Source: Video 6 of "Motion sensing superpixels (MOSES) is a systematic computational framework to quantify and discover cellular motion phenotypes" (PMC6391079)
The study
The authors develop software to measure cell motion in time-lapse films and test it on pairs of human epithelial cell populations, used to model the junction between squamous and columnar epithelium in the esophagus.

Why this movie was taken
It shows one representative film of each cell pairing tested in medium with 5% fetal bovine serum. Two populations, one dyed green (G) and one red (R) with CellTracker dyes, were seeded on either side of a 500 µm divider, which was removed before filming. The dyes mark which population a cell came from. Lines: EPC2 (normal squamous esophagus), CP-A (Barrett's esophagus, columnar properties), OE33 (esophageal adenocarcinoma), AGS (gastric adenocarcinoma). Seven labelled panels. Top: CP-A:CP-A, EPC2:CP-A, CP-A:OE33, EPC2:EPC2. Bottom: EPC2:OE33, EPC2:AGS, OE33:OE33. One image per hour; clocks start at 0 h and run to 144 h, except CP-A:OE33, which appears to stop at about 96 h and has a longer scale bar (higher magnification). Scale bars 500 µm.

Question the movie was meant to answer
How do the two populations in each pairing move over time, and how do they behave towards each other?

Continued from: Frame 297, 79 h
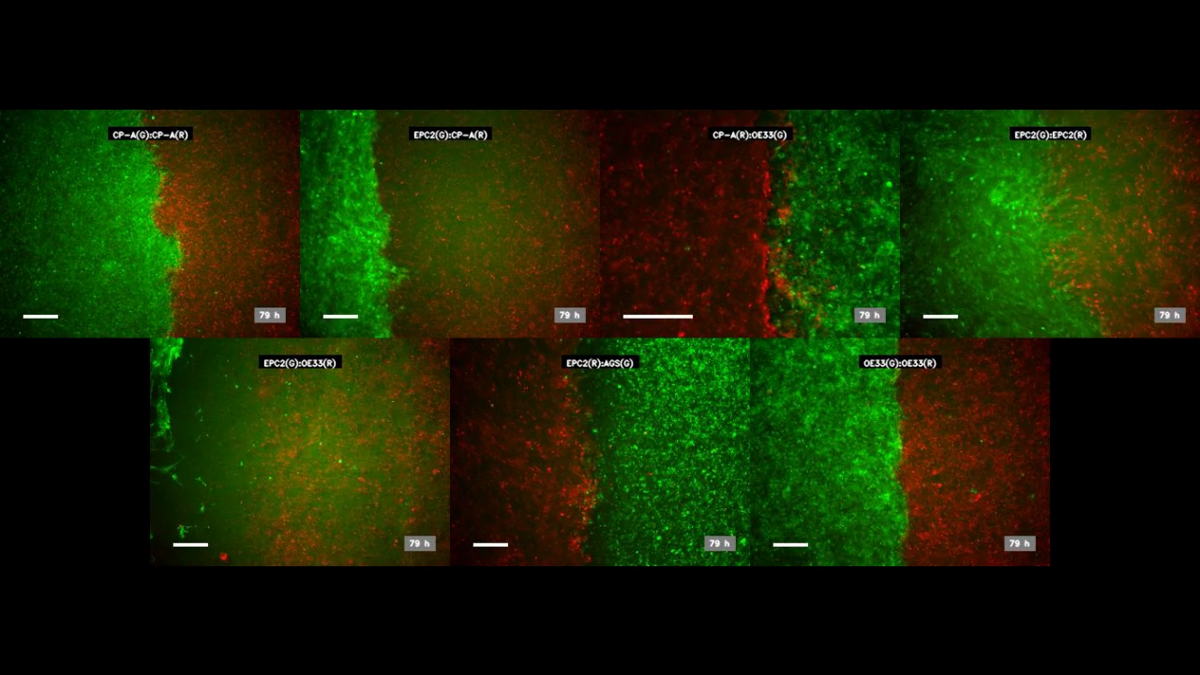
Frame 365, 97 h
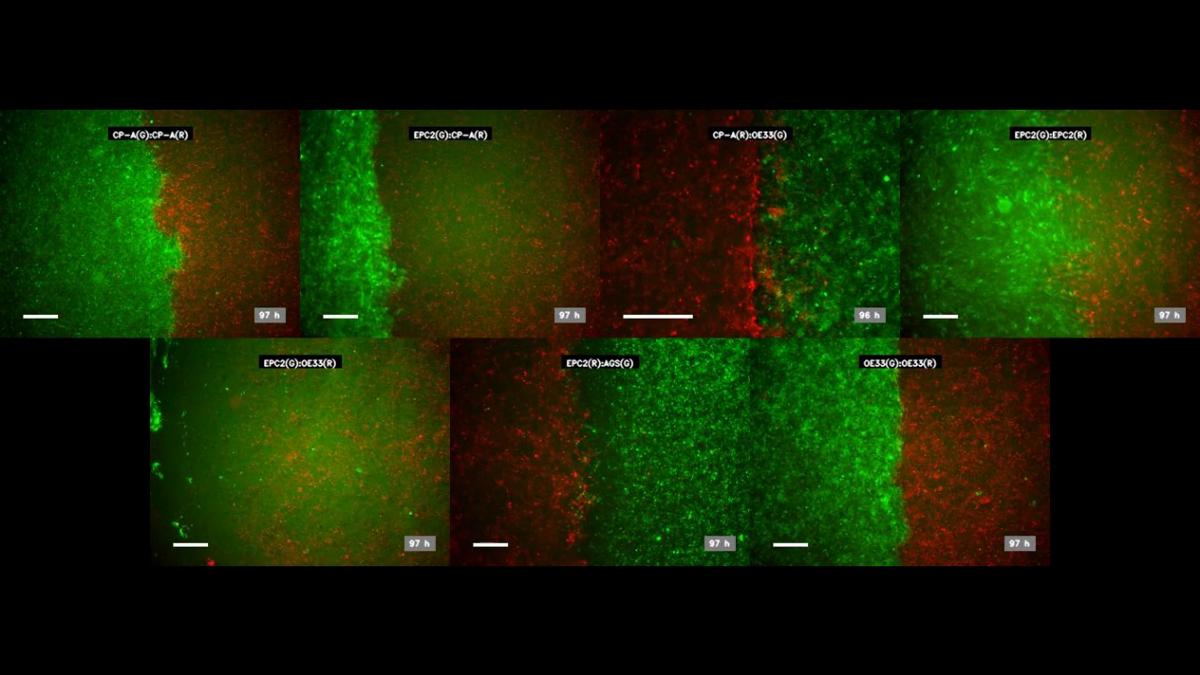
EPC2 and CP-A are in a standoff. After losing ground for about two days, EPC2 has held its border within about 50 µm throughout this interval, and its remaining sheet stays dense and continuous. Dyed cells inside both sheets have also all but stopped moving, so the layers themselves have probably jammed, rather than two active fronts pushing to a draw.

OE33 gives EPC2 no such resting point. EPC2's compact patch shrinks toward the edge of view, leaving isolated branched clusters, while the bright OE33 cluster moves about 180 µm the same way. Fading dye hides OE33's exact front, but its territory fills almost the whole view. CP-A retreats from OE33 by another 80 µm or so, slower than before, as both sheets slow to a few micrometres per hour. The border stays straight, with CP-A cells still stranded beyond it, so these are probably trapped survivors of the earlier advance.

In EPC2:EPC2, a dense stream pushes the mid-border roughly 200 µm, mostly before about 88 h, and reduces the tilt; cell speeds then fall. Matched sheets still flow without a stable winner. AGS edges forward by some 50-100 µm against EPC2. CP-A:CP-A and OE33:OE33 are unchanged.

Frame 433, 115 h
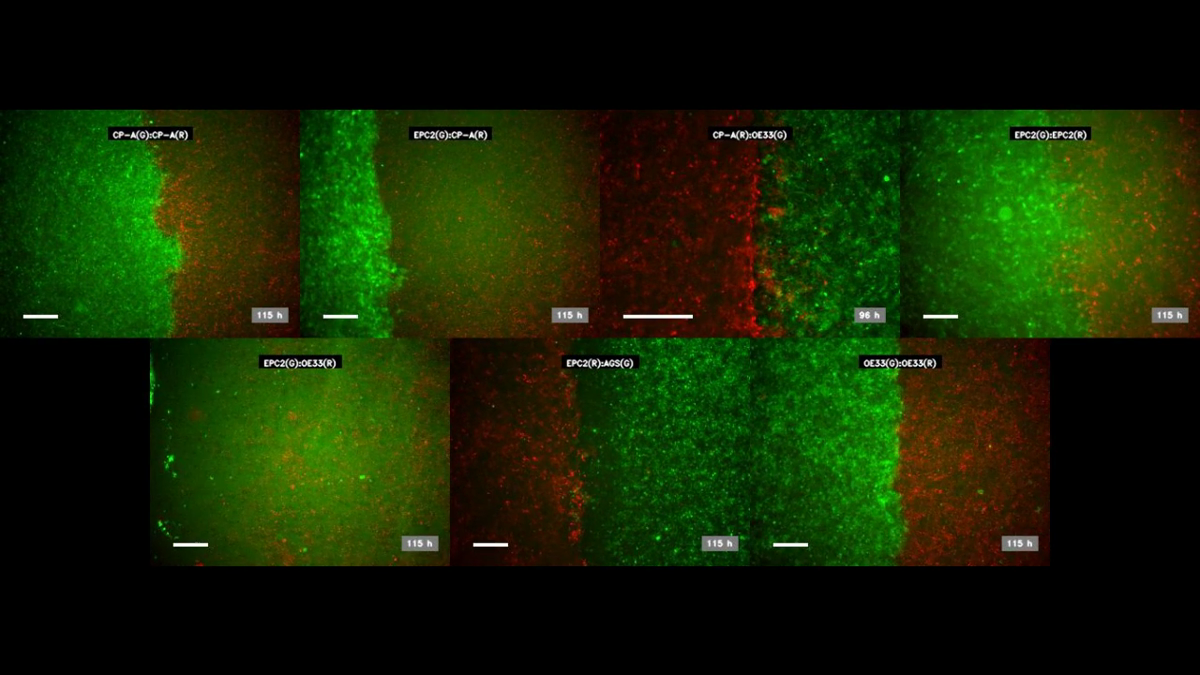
The cultures are settling into a slow, crowded state: most borders have stopped moving, probably because cells have filled the available space and now hinder one another's migration. CP-A:CP-A and OE33:OE33 keep their borders almost exactly, and EPC2 still holds CP-A at the same place in a dense sheet whose cells no longer move measurably, which strengthens the jamming reading. EPC2:EPC2 cells lose their elongated streaks and look more compact while their mixed fringe changes little, and their speed falls to about 5 µm/h, so the streaming is dying down.

OE33 has not quite settled. Its bright cluster shifts another 160 µm or so toward EPC2, nearly as far as in the preceding interval. EPC2's edge patch shrinks further, while its isolated clusters move separately, one slightly back inward and another outward. They now behave as small groups rather than a sheet, perhaps still pushed locally or crawling on their own.

EPC2 concentrates into a narrower band against AGS, with little net border movement and slowing cells. CP-A:OE33 ended at 96 h, so its stillness is uninformative.

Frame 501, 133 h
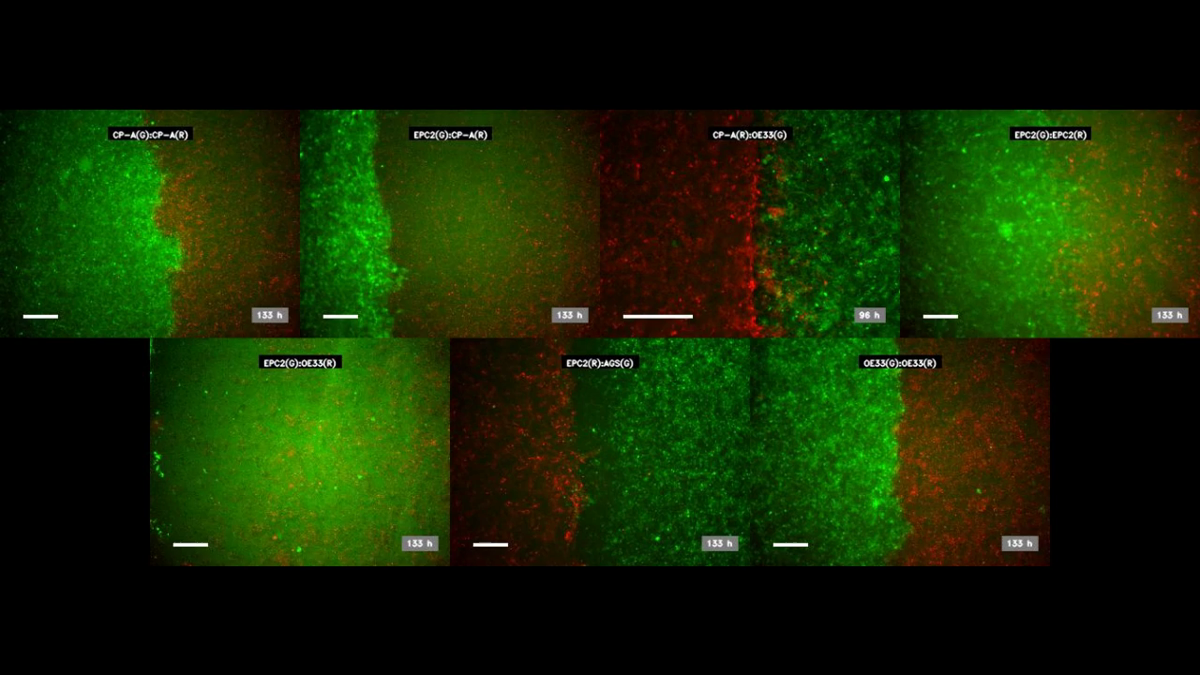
OE33 has now cleared nearly all of EPC2 from view, while most other borders are at rest. EPC2's last edge patch disappears, and the remaining clusters shift roughly 150-200 µm outward, so the brief inward move at 115 h did not last. OE33 cells near the middle of the field hardly move, so the bulk of that layer seems crowded and stalled. Residual OE33 flow near the edge, or the clusters' own crawling, probably carries them out. A few EPC2-dyed specks stay fixed within OE33, perhaps trapped cells or debris.

EPC2 still holds CP-A at the same border. CP-A:CP-A stays fixed, and OE33:OE33 shifts by no more than about 100 µm at one end. EPC2:EPC2 has now almost arrested too: its cells move at only 2-3 µm/h. One bright, round body about 200 µm wide drifts some 250 µm parallel to the fringe, but the cells around it stay put, so it is probably an aggregate gliding over the layer and does not report tissue flow. A fainter OE33-dyed disc likewise crosses the OE33 layer faster than the cells around it.

EPC2 sends a few strands into AGS without net gain.

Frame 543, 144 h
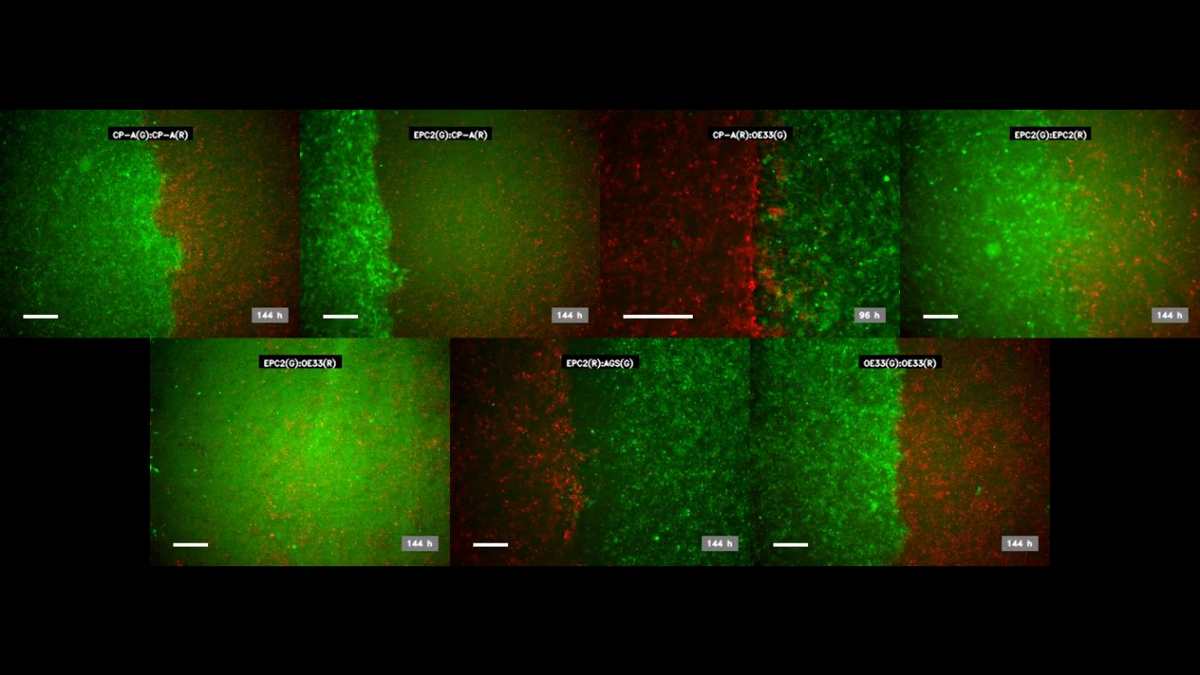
Most of the cultures end at rest, both at their borders and within their sheets. In EPC2:EPC2 the round bright body travels along the sheet and away from the mixed fringe, roughly 350 µm in 11 h, but the surrounding dyed cells move at no more than about 2 µm/h. It is therefore probably an aggregate moving over a nearly jammed squamous layer. CP-A:CP-A, EPC2:CP-A and AGS are stiller yet, at 1 µm/h or less. OE33:OE33 is the exception: its border holds, but its cells still shift by a few micrometres per hour, so that layer keeps rearranging without net gain.

The last EPC2 clusters facing OE33 dwindle to a few specks as they leave view or detach. OE33 in mid-field barely moves, so its takeover looks complete here, although diluted dye hides any unlabelled remnants.

EPC2 still holds CP-A at the same lobed border, now for nearly three days. EPC2 gathers into a denser patch against AGS, perhaps by local contraction or crowding, while its edge slips slightly. Across the film, the partner determines EPC2's fate: standoff with CP-A, loss to OE33, and a slow retreat of about 600 µm from its farthest advance against AGS, across a mixed edge.

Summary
Each epithelial sheet migrates into the space left by the divider, then contact turns migration into a contest probably set by crowding, traction and cohesion. OE33 meets itself and EPC2 by about 12 h, the CP-A and EPC2 pairings close near 13 h, CP-A reaches OE33 at 16-19 h, and EPC2, which does most of the travelling, meets AGS by about 22 h. CP-A:CP-A and OE33:OE33 then settle at nearly fixed borders. EPC2:EPC2 streams around a mixed fringe for days, then almost stops by about 120 h.

Unlike pairs diverge. EPC2 retreats before OE33 from about 12-16 h; from about 22-28 h its cells flow outward at up to 60 µm/h while OE33 follows at about 10, its sheet tears from 47-60 h, and it has almost left view by 133 h. CP-A takes roughly 700-900 µm from EPC2 between 22 and 75 h, then both sheets come to rest. CP-A first invades sparse OE33, turns back from about 50 h and retreats until at least 95 h. AGS slowly takes back about 600 µm after EPC2's farthest advance at 28 h. Forces and cell density were not measured.

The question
Partly answered, although the border behaviour is clear. All gaps close (0-22 h), but what follows depends on the partner. Like pairs of CP-A or OE33 stay separate and balanced (47, 97, 144 h), whereas EPC2:EPC2 blends locally (47-144 h). EPC2:CP-A shifts, then forms a stable, sharp border (79, 97 and 144 h match). EPC2 gives way to OE33 (22, 47, 97 h). CP-A:OE33 reverses direction (47 versus 95 h), and EPC2:AGS mixes at an edge that drifts toward EPC2.

One film per pairing cannot show reproducibility, though the study's companion 5% serum film repeats the EPC2:CP-A and EPC2:OE33 outcomes over 96 h. Pushing cannot be fully separated from retraction. Dye dilution blurs late fronts, and the diffuse late glow over OE33 is probably background, not returning EPC2.

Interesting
1. The sheets come to rest at very different times: CP-A:CP-A by about 55-60 h, EPC2:CP-A by 75-80 h, EPC2 against AGS by about 110 h and EPC2:EPC2 by about 120 h, while OE33:OE33 cells keep shuffling at a few micrometres per hour behind a fixed border. Crowding may jam normal and Barrett's cells but not OE33. The order is clear in these films; the mechanism is a guess. Track nuclei, measure neighbour exchange and density, and perturb cadherin junctions.

2. EPC2 stops retreating from CP-A at about 72-78 h, when cells on both sides also stop, but never stops before OE33. Joint jamming may end the first contest, and persistent OE33 motion may prolong the second. EPC2's faster outward flow suggests it partly withdraws. Vary seeding density, map traction, block division and film a wider field.

3. CP-A turns back from OE33 while OE33 is still nearly stationary, and leaves strands behind (47-95 h). Recoil of the CP-A sheet is therefore likelier than an OE33 push as the trigger. I am fairly confident of the order and the stranding, less of the cause. Match starting densities, cut the CP-A sheet behind its front, and use stable nuclear labels and confocal imaging to separate trapping from overlap.

